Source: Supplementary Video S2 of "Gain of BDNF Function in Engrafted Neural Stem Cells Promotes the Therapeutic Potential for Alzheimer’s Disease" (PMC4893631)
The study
The authors transplant GFP-expressing mouse neural stem cells (NSCs), with or without BDNF overexpression, into the hippocampus of 16-month-old Tg2576 mice, an Alzheimer's disease model, and test the fate and function of the grafted cells.

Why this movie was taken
It is part of the calcium imaging of grafted and host cells in 150 µm acute brain slices, 4 weeks after transplantation, at 37 °C with a 40x objective. The opening image, labelled "Engrafted GFP-NSC", shows GFP (green), which marks grafted cells. The later frames are a pseudocolour image of the calcium indicator calcium orange, loaded into the slice; brighter colour means higher calcium. In the protocol, the first 200 s are in artificial cerebrospinal fluid with nothing added, then 90 mM potassium chloride is applied. The matching figure shows the dentate gyrus and a BDNF-NSC; the movie itself is not labelled with the graft type. Frame interval, scale and the frame of KCl addition are not given.

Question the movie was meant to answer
Does calcium change in the grafted cell and in neighbouring host cells, before and after high potassium, and how do their signals relate in time?

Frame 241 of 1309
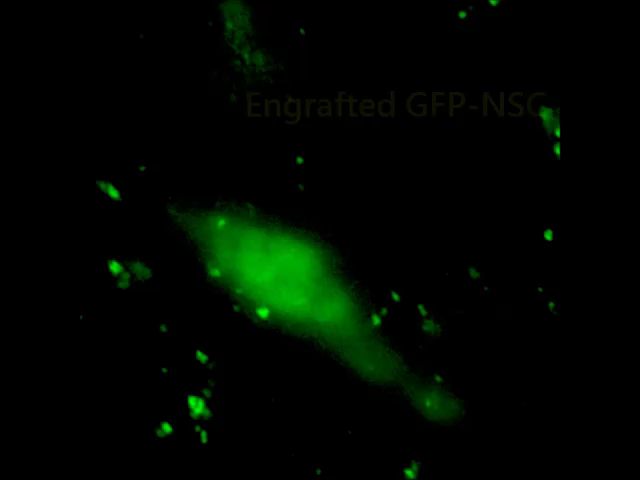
A grafted neural stem cell has survived four weeks in the hippocampus of an Alzheimer's-model mouse and still makes GFP, which fills an elongated soma that tapers to a short point at one end and extends a thicker process with a swelling at the other. The opening title card calls it a BDNF-NSC at 28 days, so this is the BDNF-overexpressing graft type. The polarised shape would suit a differentiating neuron, but GFP reports graft origin, not fate. A second, fainter GFP-bearing structure nearby may be another grafted cell or process out of focus. The small scattered bright specks could be graft fragments or, in tissue this old, autofluorescent lipofuscin. The host cells lack GFP, so the dark surroundings are not empty tissue.

In a working circuit, neurons keep cytosolic calcium low. Depolarisation opens voltage-gated calcium channels, and transmitter release can then excite neighbours. Calcium orange will follow this in graft and host together, first at rest and then in 90 mM KCl, which should shift the potassium equilibrium potential enough to depolarise most cells directly. A shared rise in KCl would therefore show excitability or calcium-handling capacity; linked activity before KCl would be more suggestive of communication.

For now, this frame establishes the graft's identity and position, and says nothing yet about its calcium.

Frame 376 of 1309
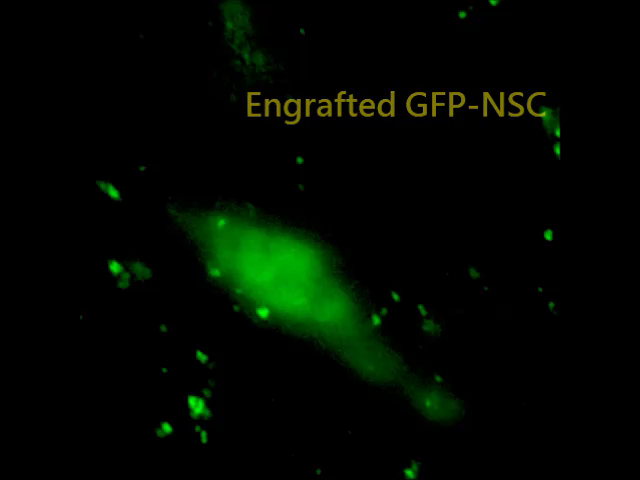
The grafted cell shows no change here: its soma, tapered end and swollen process keep the same outline and the same GFP brightness, as do the fainter structure nearby and the surrounding specks. This is probably one still image held under its caption, so the constancy says nothing about whether the living cell was quiet, active or moving its processes.

Even in a live recording, steady GFP would be expected, because the protein is stable and its level turns over across hours to days, while calcium transients last from a fraction of a second to many seconds. Ordinary GFP also has no calcium-sensing domain, so the cell could fire or release calcium from its stores without altering this signal. The useful information remains anatomical: this outline is what will separate graft from host once the calcium orange signal, which loads into both, appears.

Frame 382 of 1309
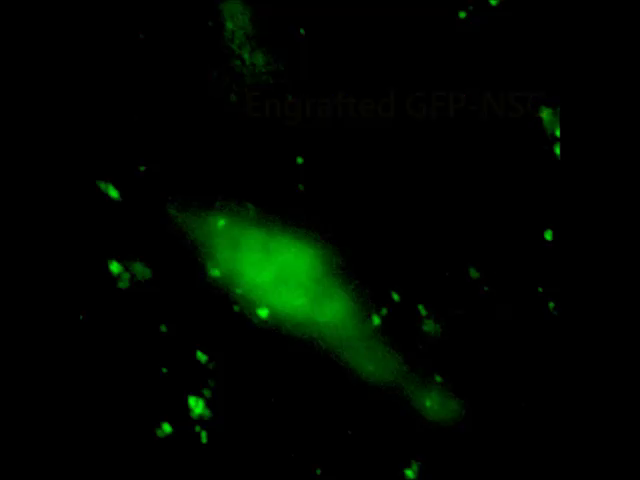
The grafted cell and its surroundings show no biological change: GFP keeps the same outline and brightness in the soma, the tapered end and the swollen process, and only the caption fades. This fits a held still image, so it still tells us nothing about the cell's calcium or excitability.

With the caption gone, one more GFP-bearing patch is easier to see at the edge of the field, cut off by the image border. It could be part of another grafted cell or a process, or autofluorescent material like that suspected in the specks. This matters for the comparison to come, because a calcium response there, or in the fainter structure noted earlier, could not safely be counted as a host response. The reverse caution also applies: a lack of visible GFP makes a neighbour probably host, but weak expression or a position out of focus could hide a grafted cell.

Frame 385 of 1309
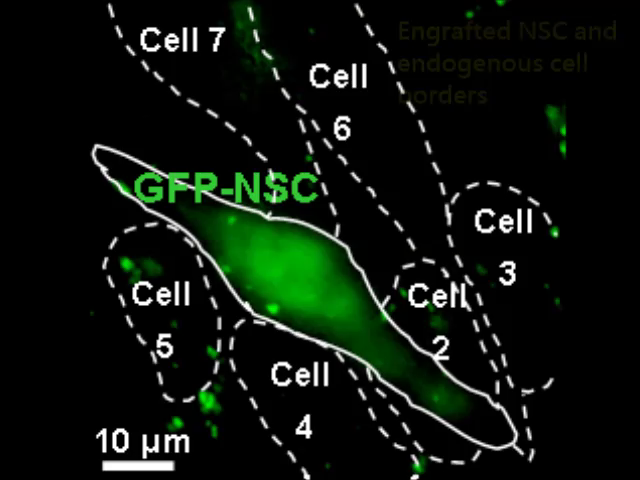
The grafted cell now appears among its neighbours, packed closely enough that several of them could influence it directly. The authors' borders place six cells they call endogenous (2 to 7) around the graft, several abutting its outline. Light microscopy cannot resolve a synaptic cleft about 20 nm wide, so this shows proximity, not synapses or gap junctions. Some borders overlap or continue past the graft, so processes may cross at different depths and mix their calcium signals.

By the scale bar, the graft's outline spans roughly 70 µm, beyond the clearly visible GFP at both ends. The tips are probably thin or out of focus, and the borders may come from the calcium dye image. Specks inside cells 2 and 5 fit lipofuscin in aged host cells, though graft debris remains possible. The fainter GFP structure lies at the border of cells 6 and 7, so their host identity deserves caution. No calcium is shown yet; the slightly altered GFP appearance reflects a new still image.

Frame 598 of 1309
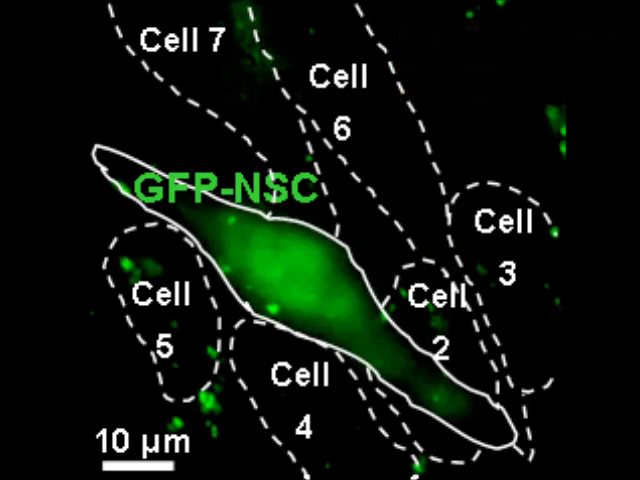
The grafted cell and its neighbours show no biological change: GFP keeps the same outline and brightness, and only the caption comes and goes over a held still image. This stretch therefore carries no information about calcium or excitability.

The map does suggest what to compare next. Cells 2, 4, 6 and 7 are drawn against the graft, whereas cell 5 lies across a narrow gap and cell 3 is set apart beyond cell 2. If signals passed mainly through direct soma contact, the abutting cells should tend to follow the graft's calcium first. Bath potassium should instead raise calcium broadly, with delays set by solution access and each cell's excitability. Contact order would still be weak evidence, because neurons commonly synapse through fine processes that these borders may miss.

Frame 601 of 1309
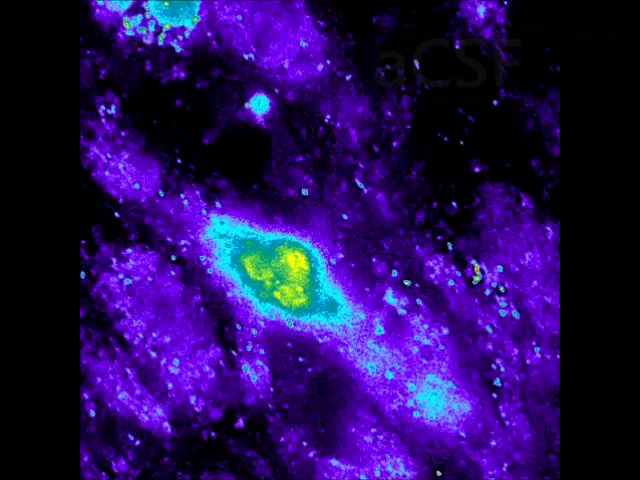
The grafted cell enters the calcium recording with the strongest signal of the mapped cell bodies near the centre. Calcium orange fills its soma, with three brighter patches in the middle, and its swollen process, while neighbouring host cells are mostly dimmer and uneven. This is a change of image from GFP to calcium dye, not a calcium rise. The emerging "aCSF" caption puts it in the unstimulated period.

A single-wavelength dye cannot give absolute calcium, so the graft's brightness could reflect higher resting calcium, but also better loading, a thicker or better-focused soma, or some GFP bleed-through. The central patches probably reflect dye in the nucleus or organelles. Only change within each cell over time will be informative.

Weak dye signal continues past the visible GFP at the tapered end, supporting the idea that the outline came from this image. A speck near cells 2 and 3 is bright in both channels, as broad-spectrum lipofuscin would be. A bright rounded body within cell 7's border may be a well-loaded or damaged cell.

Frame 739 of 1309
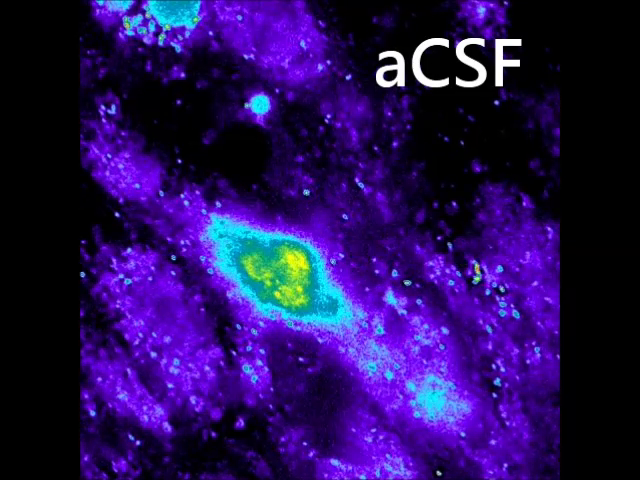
The grafted cell and its host neighbours hold their calcium steady in plain aCSF. The graft's soma and swollen process stay about equally bright, and the dimmer host cells show no rise that outlasts the flicker between images. The fine grain changes from image to image, so this is probably a live recording and the steadiness is informative, unlike that of the held GFP stills.

At rest, calcium pumps and exchangers balance leak into the cytosol, and such a balance probably explains the flat signal. The graft shows no progressive calcium overload of the kind a failing cell might develop. Silence is not proven, since single spikes or brief events in fine processes could escape slow sampling. With no clear transients in either population, there is also no spontaneous graft–host coordination to assess yet.

The three central patches in the graft partly merge and change outline without overall brightening, so they may be small differences exaggerated by the pseudocolour steps rather than distinct organelles.

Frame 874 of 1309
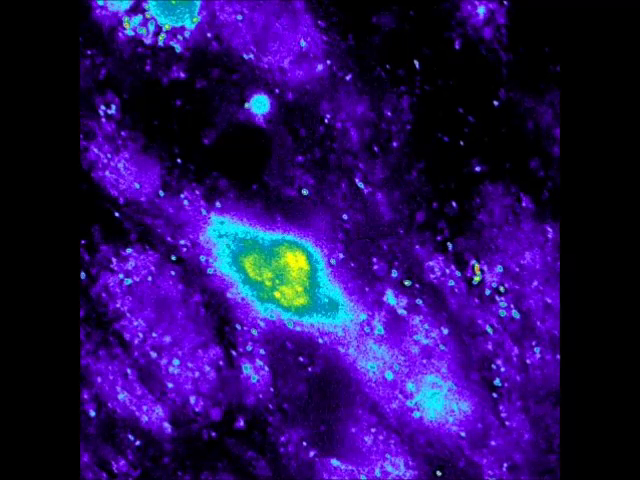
The grafted cell and its host neighbours still hold calcium near its resting level. The graft's soma and swollen process end the interval about as bright as they began, and no neighbour shows a rise that persists. The aCSF caption has faded with no potassium label in its place, so this is probably still baseline. Without a sustained downward drift, there is also little sign of dye loss or bleaching, and a later rise could be read against a stable resting signal.

A brief dimming affects the graft and much of the surrounding tissue together, then reverses. That is more likely a fluctuation in illumination or focus than a shared calcium fall, and it warns that simultaneous small changes need not mean graft–host coupling.

The graft's bright central patches keep returning in the same places, so they probably reflect real differences in dye content or cell thickness, with only their outlines exaggerated by the pseudocolour steps.

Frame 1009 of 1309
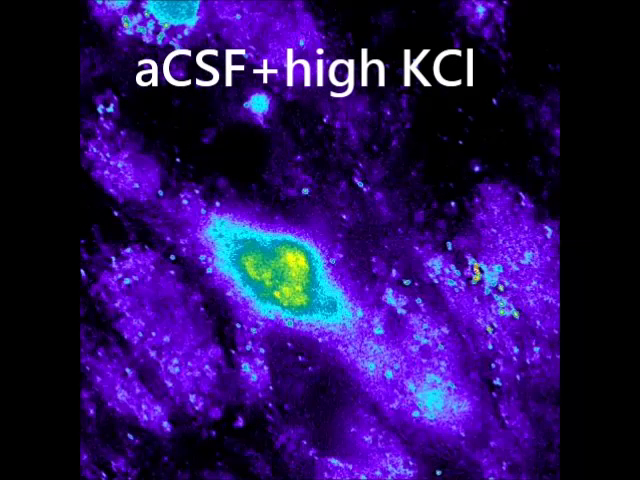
The mapped host cell 3 now responds to high potassium before the graft does. When the "aCSF+high KCl" caption appears, graft and neighbours brighten together by about a tenth. That is more like a change in lighting or display than a calcium response, because every cell shares it almost equally. They then only flicker for most of the interval. By the end, calcium orange in cell 3 stands about 50% above rest relative to the rest of the field, including around the specks beside the double-channel speck, and cell 2 is just starting to rise. The field as a whole is dimming, so brighter illumination cannot explain this local rise; the graft only dims with the field.

Potassium at 90 mM would bring the potassium equilibrium potential to roughly −12 mV, so cell 3 has probably depolarised and admitted calcium through voltage-gated channels. Glutamate released nearby could add to this, and an astrocyte could respond too. A local focus shift or swelling is less likely, because the specks and cell outline hold their places.

The host leading argues against the graft triggering this rise, but uneven potassium arrival could set the order. The caption may also precede arrival at the cells, so the quiet graft is not yet unresponsive.

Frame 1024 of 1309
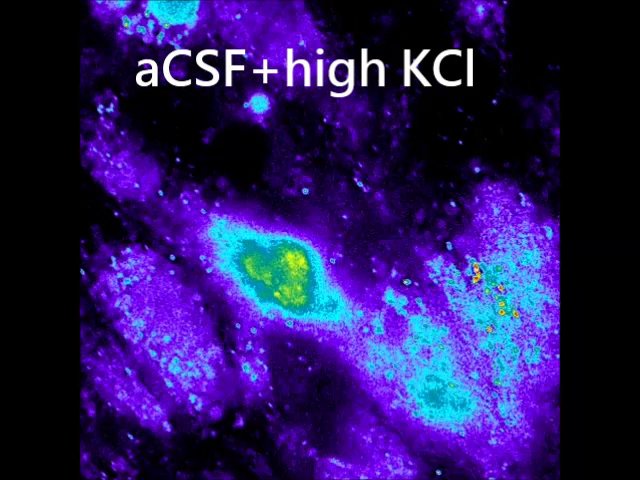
The calcium response to high potassium spreads from cell 3 into its neighbour cell 2, and cell 5 on the graft's opposite flank responds too, while the graft's soma does not. Cell 3 climbs to about 2.5 times its resting signal. Late in the interval calcium orange rises across cell 2 and continues without a boundary over the graft's swelling, which the authors' borders place against it. Cell 2 begins first. This rise therefore cannot be assigned to the graft: cell 2 may lie above or below the swelling and mix its signal in, although the graft's process may also be taking part.

Cell 5 brightens along its body at nearly the same time, to about 40% above rest, although it lies well beyond the soma. Most other tissue stays level or slightly dimmer, so brighter illumination is unlikely.

Direct depolarisation opening voltage-gated calcium channels probably drives each cell. With the soma between them still flat, a simple potassium front seems insufficient without differences in excitability, potassium access or dye response. Host leading graft soma fits transmission, but direct depolarisation with different delays explains it equally well.

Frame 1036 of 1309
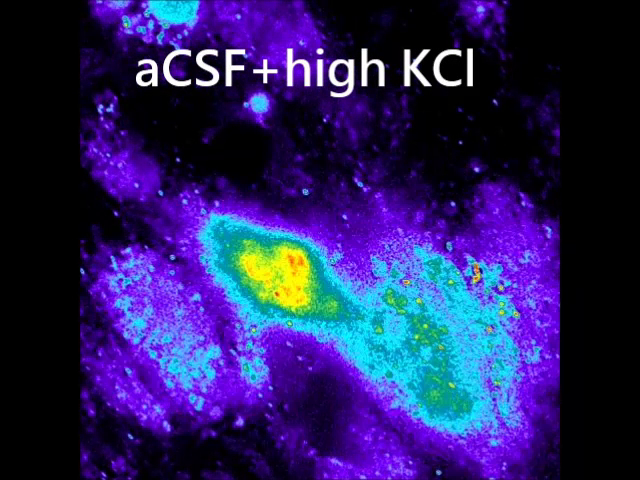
The graft's soma now joins the high-potassium response, after host cells 3, 2 and 5. Calcium orange rises strongly over cell 2 and the adjoining swelling, then along the connecting process, and the soma then climbs to nearly 50% above rest. Because cell 2 and the swelling brighten as one region, an internal spread from the graft's own swelling to its soma is possible but not shown; cell 2, touching the graft, could equally be the leader. Cell 3, which led, is already falling back.

Depolarisation spreads through a cell in milliseconds, so a visible lag probably reflects slow transmitter or potassium build-up, calcium release from stores, or different excitability. Spreading depolarisation is another candidate; it travels at about 1.7–9.2 mm per minute (PMC9410770) and would cross this field in seconds, but without the frame interval the speed here cannot be compared. The decline in cell 3 could mean channel inactivation and calcium extrusion.

Cell 5 wavers but stays above rest and ends higher, so its response is real. It began before the soma between it and cell 2, which argues against one simple front sweeping across the field. Host-before-graft order still does not establish synaptic transmission.

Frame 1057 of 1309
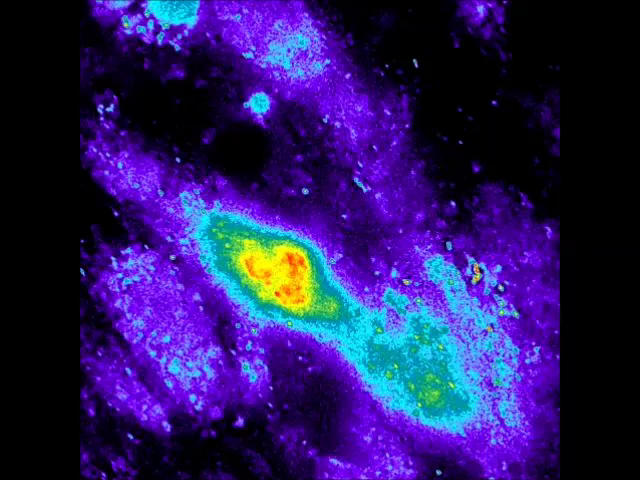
The graft's calcium response to high potassium peaks and begins to ease as host cell 6 responds. Calcium orange in the soma climbs to about 60% above rest, holds, then slips back. The swelling dips and rises again, and cell 2 outside the graft's outline does the same, which strengthens the suspicion that much of the swelling's signal is cell 2's. Calcium entry into the soma is probably starting to be balanced by channel inactivation and by pumping out of the cytosol or into stores.

After the soma's main rise, cell 6 brightens abruptly along its body beyond the round dark space and its long process, reaching about 1.7 times rest at the body. Tissue at the end of cell 6 nearest cell 2 was already bright, so the response may have travelled up from there, although the two regions could be different cells. Its lag behind the graft also permits transmission from the graft, but this is untested.

Cell 5 remains clearly raised, then declines, while most of cell 3 returns close to rest, so activation has passed through neighbours on both flanks rather than only on one side. Direct depolarisation with cell-specific delays remains enough to explain this.

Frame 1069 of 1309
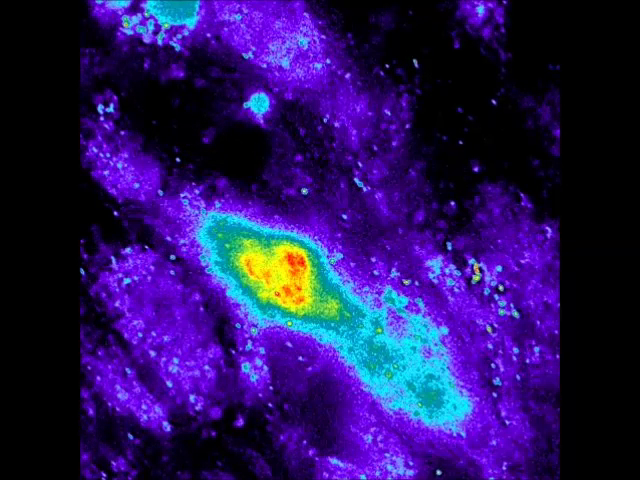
Calcium recovers unevenly: host cells lose their high-potassium response while the graft's soma still holds its own. Cell 5 returns to rest, the last raised tissue at the border of cells 2 and 3 drops abruptly, and cell 2 declines steadily together with the graft's swelling. The soma brightens again, holds, and returns only to about its starting level, so it is on a plateau. The connecting process beside it holds with the soma instead of following the swelling.

This split again suggests that the swelling's signal comes largely from overlapping cell 2, rather than from a small graft compartment clearing calcium faster. The soma may keep non-inactivating calcium channels open, or receive calcium back from stores or mitochondria. Dimmer lighting cannot explain a host fall while the soma brightens.

Cell 6, the late responder beyond the dark space, holds, then partly dims. Sequential rise and recovery fit a passing depolarisation, but washout timing is unknown and neither order demonstrates synaptic transmission.

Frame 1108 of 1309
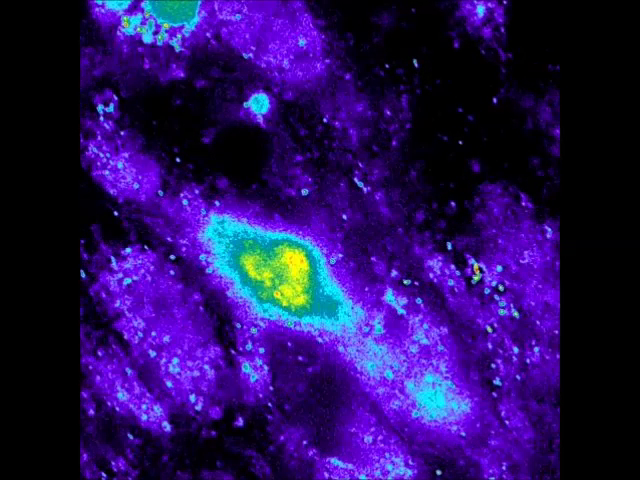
The graft's soma now leaves its plateau and recovers, after cell 2 and the swelling beside it. Calcium orange over cell 2 and the swelling drops quickly to rest, and cell 6 does the same. The soma and its connecting process then fall together in a slower decline and reach their resting level before the end of the interval. That shared time course is what one continuous cell would give, and the swelling's early recovery matches its neighbour better than its own soma.

The rounded body near the dark space and many specks do not fade with the graft, and unresponsive tissue even brightens midway, so dimmer light or bleaching cannot explain the fall.

Calcium pumps in the plasma membrane and endoplasmic reticulum are probably now outpacing entry. If potassium is still high, depolarisation would hinder sodium–calcium exchange, making channel inactivation important; washout would also explain the fall. Full recovery indicates working calcium clearance, not neuronal identity or synaptic input. As graft and mapped neighbours rest, a host body in cell 7, at the field's edge, begins to brighten.

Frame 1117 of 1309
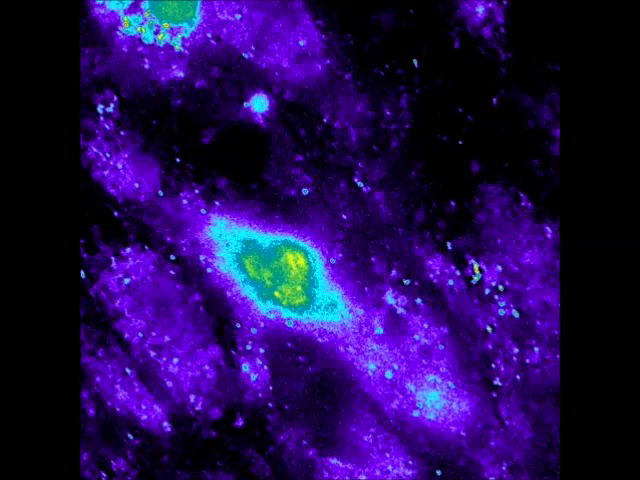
The graft is now at its resting calcium level, and a host body within cell 7, at the field's edge, begins a new rise. The soma and the swelling look dimmer at the last step, but so do all the mapped neighbours, the double-channel speck and the rounded body by the dark space, each by about a fifth to a sixth. So uniform a loss points to lighting or display, not to calcium clearance, and relative to the surrounding tissue the graft does not fall.

Against that dimming, the cell 7 body gains signal and stands more than 40% above rest relative to the field. Calcium entry through voltage-gated channels or release from stores could drive it, and high potassium may still be present, since the washout time is unknown.

No other mapped host cell rises with it. The graft's first response is therefore over before this host rise is established, and the two are separate in time. There is no sign yet that the graft follows, and none that it triggered cell 7.

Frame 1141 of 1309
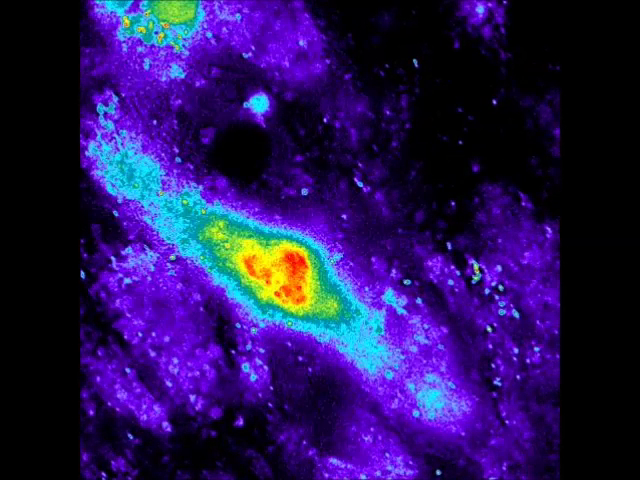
The graft begins a second calcium rise, entered from its tapered end, after the host body in cell 7 has risen. Cell 7 climbs first; signal then appears in the unmapped tissue between it and the graft, roughly 20 µm across, and in the thin tip of the graft's outline beyond its visible GFP. Calcium orange then climbs along the bridge and steeply through the soma, and finally enters the connecting process, but stops before the swelling, which has barely changed. Other neighbours, the rounded body and the double-channel speck stay near level, so brighter illumination or a general focus shift is unlikely.

The first rise reached the soma from the opposite side, so a single passing potassium front cannot explain both. Renewed local depolarisation, glutamate or potassium released by cell 7, or a slow calcium wave sustained by store release would fit better; the potassium level now is unknown.

Most of the tip region lies inside the authors' border for the graft, so it is probably the graft's own process, although host tissue may overlap it. The order cell 7, tip, soma is compatible with host-to-graft signalling, without proving it. The renewed rise also shows that the graft remains responsive after clearing calcium.

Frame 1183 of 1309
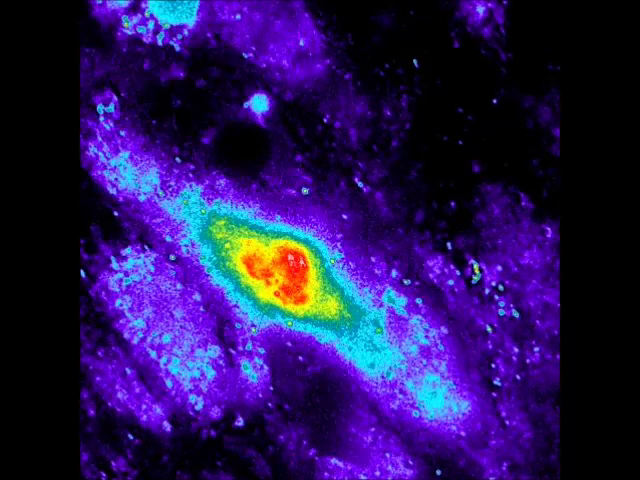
The graft's soma carries its second calcium rise further and holds it, while host cell 5 and then cell 2 join. The soma climbs to more than twice its resting signal and stays there, so entry or store release probably keeps pace with clearance. Cell 7, which led, returns almost to rest, and the graft's thin tip fluctuates and finishes lower, as does the bridge; the soma therefore outlasts what preceded it.

Cell 5, on the soma's opposite flank, rises from about two thirds of the way through and reaches nearly twice rest along its body. This follows the graft, which permits graft-to-host signalling, but delayed depolarisation by potassium would look the same.

The connecting process is high with the soma, yet the swelling stays flat until the very end, when it brightens at the same moment as cell 2 beside it. A continuous wave along the graft explains that poorly; cell 2 overlapping the swelling, or separate local entry there, would fit better. Unresponsive tissue changes little or slightly dims, so uniform brightening is excluded.

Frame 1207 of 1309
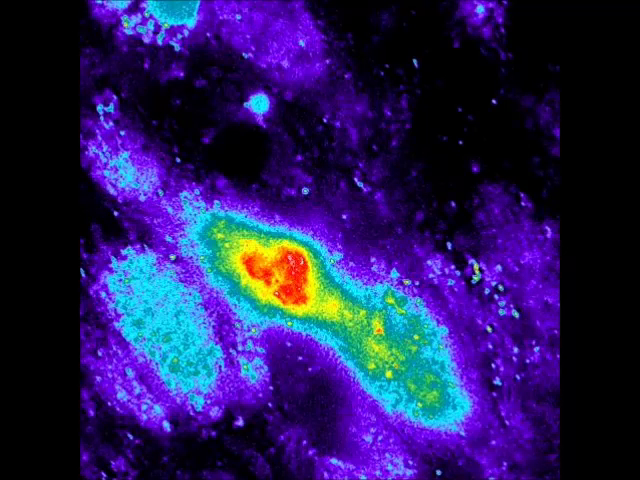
Host cells 5 and 2 keep raising their calcium while the graft's soma begins to ease from its plateau. Cell 5 climbs unevenly from nearly twice to about two and a half times its resting signal, and it never returns to rest in between, so its response is sustained. Cell 2 and the graft's swelling step up together, ending about twice and 1.8 times rest, and the connecting process between swelling and soma also brightens.

The last step exaggerates this, because unresponsive tissue, including the rounded body, brightens a little too. The rise in cell 5, cell 2 and the swelling clearly exceeds that shared change, while tissue at the graft's tapered end loses signal relative to the field.

The soma was high well before these cells, so graft-to-host signalling remains possible, but slow spread of its own calcium would not readily produce matching rises in two cells on opposite flanks. Shared depolarisation, or transmitter reaching both, is more likely to open calcium channels in each. The swelling again follows cell 2 more closely than its own soma, so it is weak evidence for a separate graft response. Cell 3, which led the first response, stays quiet, so this is not a replay of it.

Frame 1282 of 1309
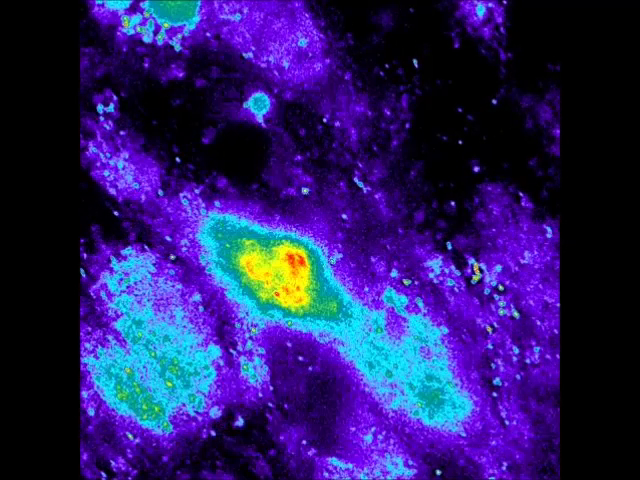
A host process or cell on the far side of cell 5 now raises its calcium while the graft's second response subsides. Cell 5 first stays at roughly twice rest for much of the interval, together with cell 2 and the graft's swelling, so their shared rise was sustained rather than a brief jump. Calcium orange then climbs abruptly in a narrow strip beyond cell 5, fills the darker gap and keeps the adjoining half of cell 5 bright while its other half fades. This late rise advances toward the graft, not from it. Local depolarisation opening calcium channels, with store release or nearby transmitter, could drive it; direct triggering by the graft is not supported, though delayed or indirect signalling remains possible.

The graft's soma drifts down towards rest. The swelling declines too, with partial rebounds shared by cell 2, so its time course says little about clearance in the graft's own process. The whole field brightens late, including the rounded and edge bodies, which makes the soma look higher than its calcium warrants; the strip rises well beyond that shared change.

Cells on both flanks therefore outlast the graft's decline, or are recruited during it, which one passing front would not produce.

